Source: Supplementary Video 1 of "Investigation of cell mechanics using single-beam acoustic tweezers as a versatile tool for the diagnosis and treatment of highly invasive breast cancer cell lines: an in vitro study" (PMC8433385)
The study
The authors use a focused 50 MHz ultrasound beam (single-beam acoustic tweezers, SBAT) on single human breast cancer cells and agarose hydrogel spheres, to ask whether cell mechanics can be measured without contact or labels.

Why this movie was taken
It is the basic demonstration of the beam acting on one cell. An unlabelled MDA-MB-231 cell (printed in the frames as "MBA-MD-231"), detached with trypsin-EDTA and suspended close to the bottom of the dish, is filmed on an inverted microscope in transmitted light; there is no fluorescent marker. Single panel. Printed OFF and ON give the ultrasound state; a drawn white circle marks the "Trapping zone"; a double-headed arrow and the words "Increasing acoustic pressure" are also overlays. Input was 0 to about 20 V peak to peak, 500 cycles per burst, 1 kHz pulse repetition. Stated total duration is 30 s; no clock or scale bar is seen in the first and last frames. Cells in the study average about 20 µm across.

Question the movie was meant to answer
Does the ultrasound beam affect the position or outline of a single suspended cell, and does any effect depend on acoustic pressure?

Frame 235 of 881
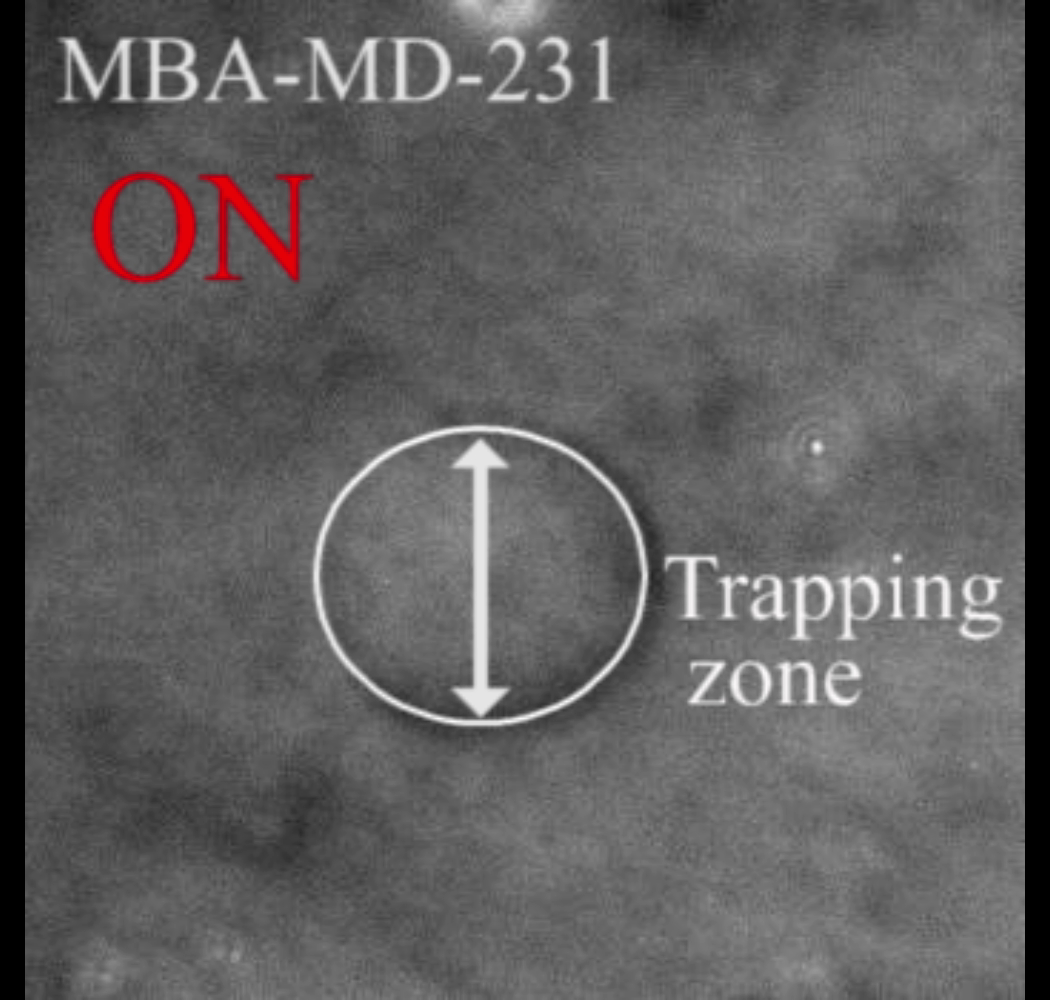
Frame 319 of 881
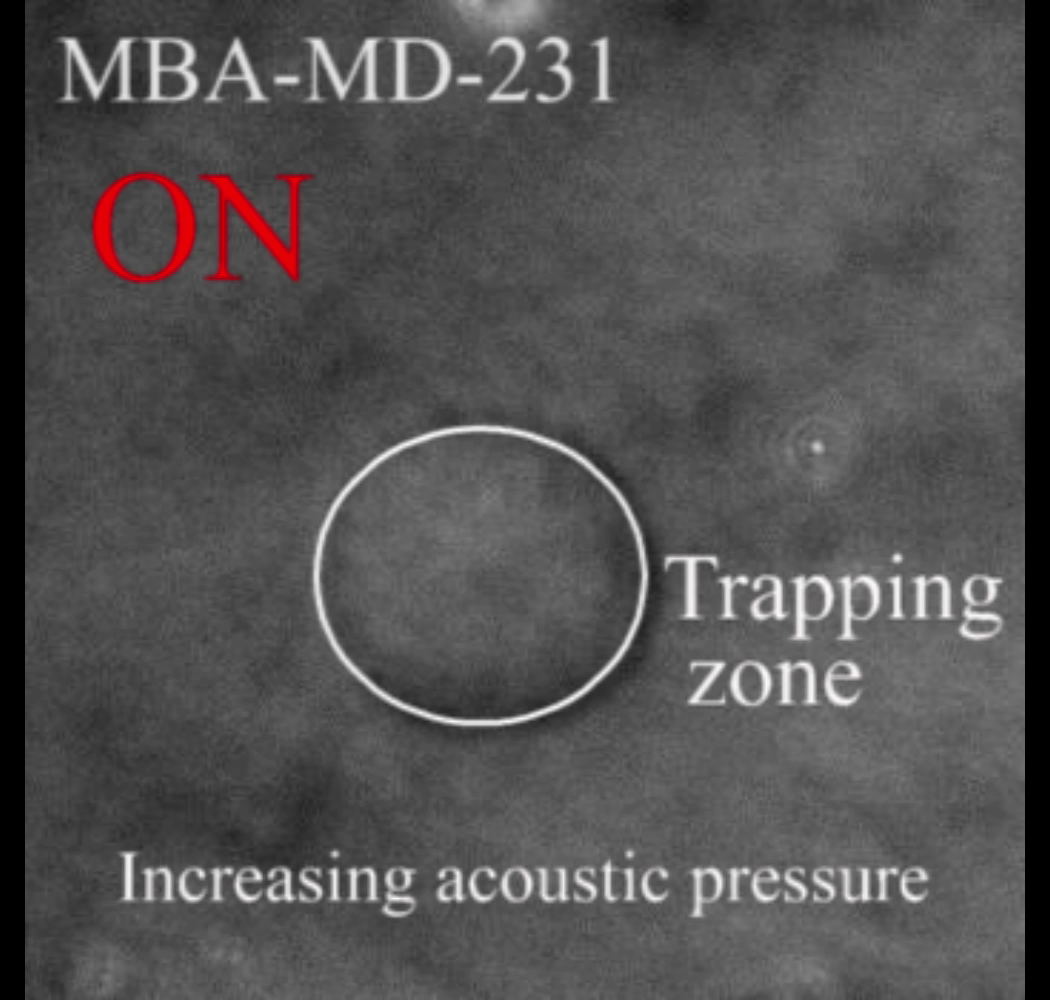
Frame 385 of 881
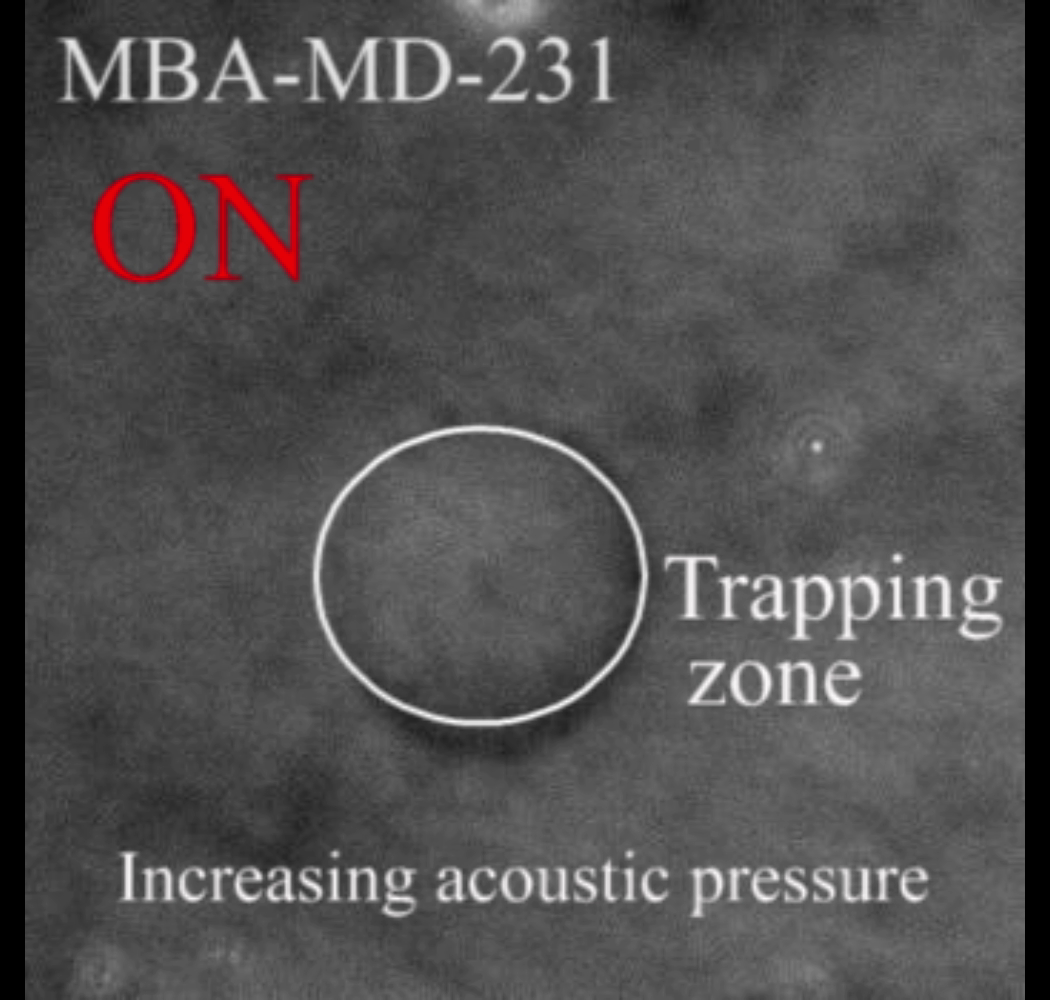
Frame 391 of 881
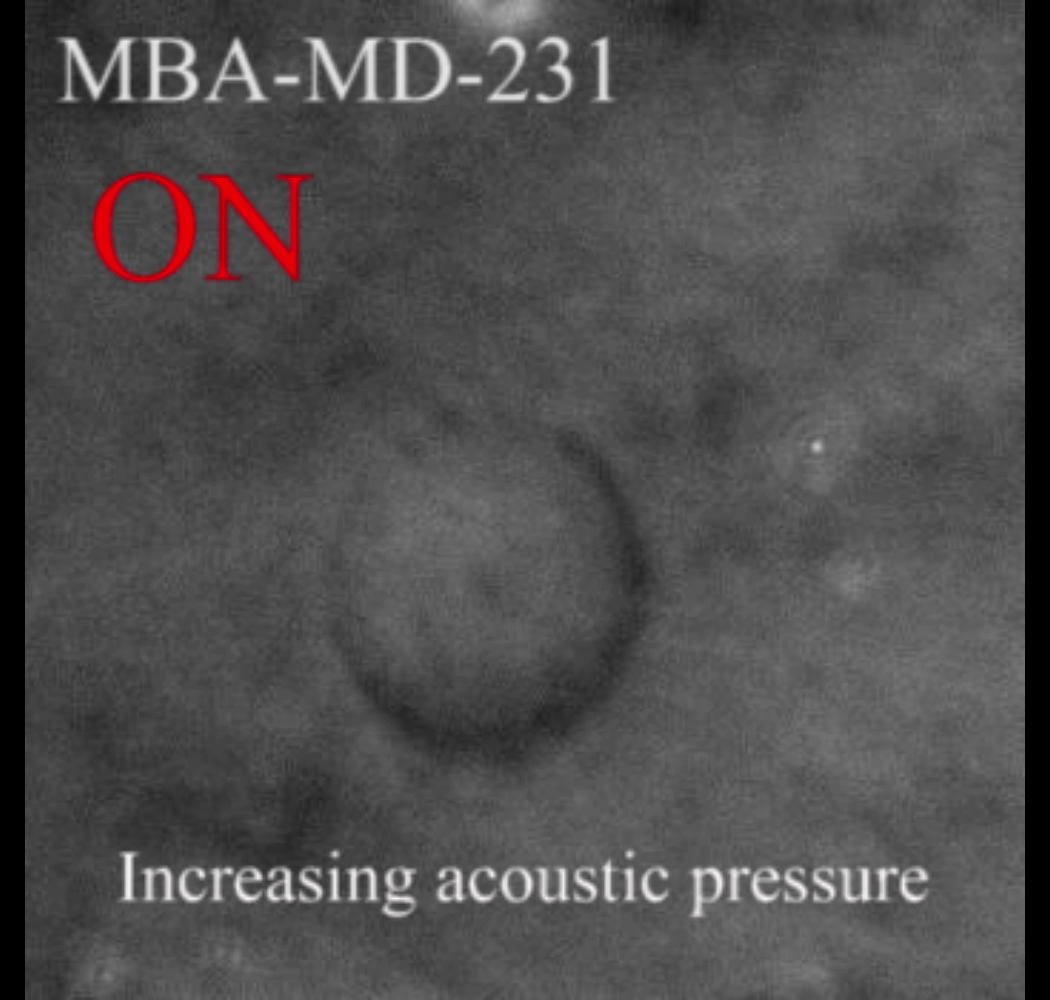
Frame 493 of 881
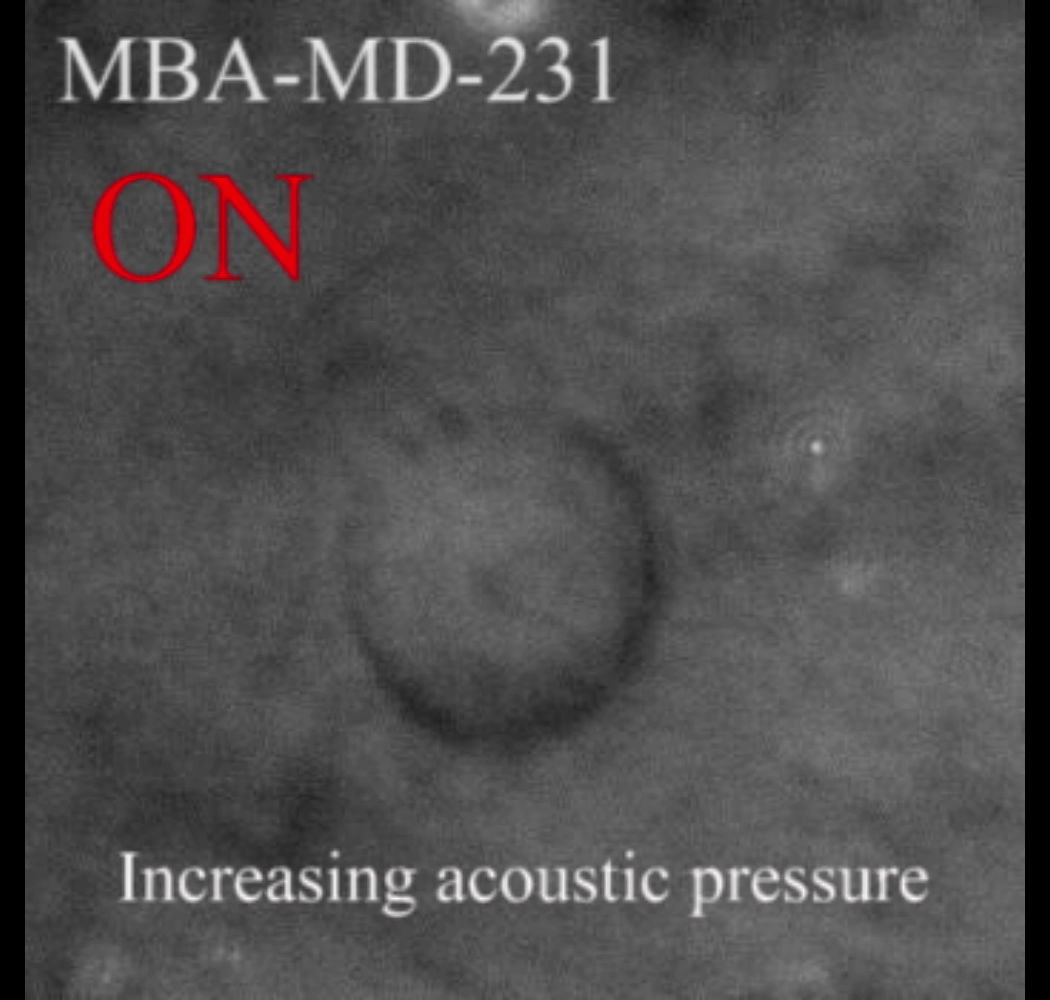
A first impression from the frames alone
The cell lengthens on one in-plane axis and narrows on the other instead of spreading in all directions. Seen: soon after live images resume under the pressure label, the lower margin moves out beyond the drawn circle while the lower-right margin retreats and the upper-right ends where it began. The earlier measurements give roughly 5% longer and about 5% narrower, so the projected area is nearly unchanged. Known: squeezing along the beam should enlarge the projected outline in every direction. Inference: a sideways force that is not symmetric about the beam axis, or an oval cell turning, fits better than axial flattening. The resting cell was already about a tenth wider than long, so the long axis switches by about a right angle, which makes turning a serious rival to stretching.

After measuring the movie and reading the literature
Trapped cell's outline changes proportions, cause unknown
In one cell held by a sound beam, the visible edge moved out at the bottom and in at the right within about a second, so its height-to-width proportion changed, but hidden margins leave open how much it lengthened or narrowed, and whether it was stretched or only tilted.

The measurement that goes against the finding comes first. Fitting whole ellipses to the cell seems to show it switching from wide to tall, but the drawn ring hides part of the edge until frame 385. When I laid the same ring over later, unchanged images of the cell, the fitted width-to-height ratio moved from 0.90 to between 1.05 and 1.09 in three late groups. That is as large as the claimed effect. The first reader's figures of 5% longer, 5% narrower and equal area are therefore not confirmed.

A narrower claim survives. The outer edge can be followed directly where it lies clear of the ring, at the bottom and right. Between frames 319 and 343, about 0.8 s, the bottom edge moves out from about 161 to 190 px from a fixed point and stays at 184-192 px; the right edge moves in from about 188 to 177-181 px. A plain shift of the cell does not fit. An elliptical term of -13.5 to -18.5 px is needed in 9 of 9 well-conditioned comparisons, and has the same sign in three poorly conditioned ones. It is absent in 12 of 12 ring-only controls, in 4 of 4 ring-plus-shift controls, and in a real later excursion of the cell. The dish and bead stay fixed. All of this is one transition in one cell. Because the top and left margins are poorly seen, the separate length, width and area remain open.

The cause is untested. I favour a slightly oval cell tilting or rolling as it settles (45%), because the change is a quick step and the cell wanders later. Flattening with displacement and unequal edges is close behind (35%); a true sideways stretch is possible (20%), although the authors report a symmetric beam. Rotation could not be followed, since the texture inside the outline belongs to the dish. No other movie repeats the experiment.

The paper shows this cell in Fig. 1 with a vertical arrow alone, plots area in Figs 2 and 3, and draws axial flattening in Figs 6 and 8 and the supplementary tif. It says uneven deformation was not predicted. The nearest paper I opened, PMC4897707, reports the same enlargement by area. Five searches found no axis-ratio report. What is left is a caution: for this cell, a single diameter may mix pose with softness.

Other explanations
(a) Flattening along the beam, plus displacement and hidden margins (about 35%). For: area is not constrained, so a net gain is allowed; the paper reports mean area +19.4% at 1.00 MPa, n=20 MDA-MB-231 cells. Against: symmetric spreading plus displacement has no cos2theta term, yet 9 of 9 well-conditioned comparisons do; unequal rim visibility or tilt would have to supply it. 
(b) In-plane stretch by a sideways force not symmetric about the beam (about 20%). For: the same cos2theta term. Against: the paper states a laterally symmetric beam profile, and no clear graded growth after 343; off-centre position or dish reflection could break symmetry, unmeasured. 
(c) Stage drift, objective refocus or splice as sole cause: rejected (change lies inside the live run). Cell moving in z is not excluded. 
(d) Ring overlay as sole cause: explains the ellipse-fit axis switch but not the outer-rim displacement.

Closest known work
PMC4897707 (opened, passages) is nearest: 30 MHz single-beam trapping of suspended breast cancer cells, transverse size and area rise with pressure, beads do not. Same assay; scored by area, no axis ratio in the passages read. Left as new: only a direction-dependent outline change in one cell, cause untested. PMC6200731 (opened, passages): leukaemia cells, area-based. PMC7281163 (opened, passages): same group's 50 MHz images classified by CNN, no axis measure in the passages read. PMC10944478 (abstract opening only): acoustic reorientation of spheroids and larvae. PMC5118718 (abstract opening only): single-beam handling of a non-spherical cell.

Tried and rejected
Whole-outline ellipse fits: rejected after the mask null, since moving the ring changes W/H by 0.14-0.19 in three of the five late groups with no shape change, by 0.05 in 721-757, and with an opposite jump (1.06-1.07 to 0.94) in 475-540. My earlier statement of 5-8% lengthening with 0-7% narrowing is withdrawn. Inner rim edge: fails its null, so the earlier reading that the right rim merely thinned is also withdrawn. Interior-texture tracking of rotation: an apparent decorrelation came from dividing by the OFF image; the texture is background. Bead and figure layout gave no sign of a large stretch of the movie. Checks failed on software errors.

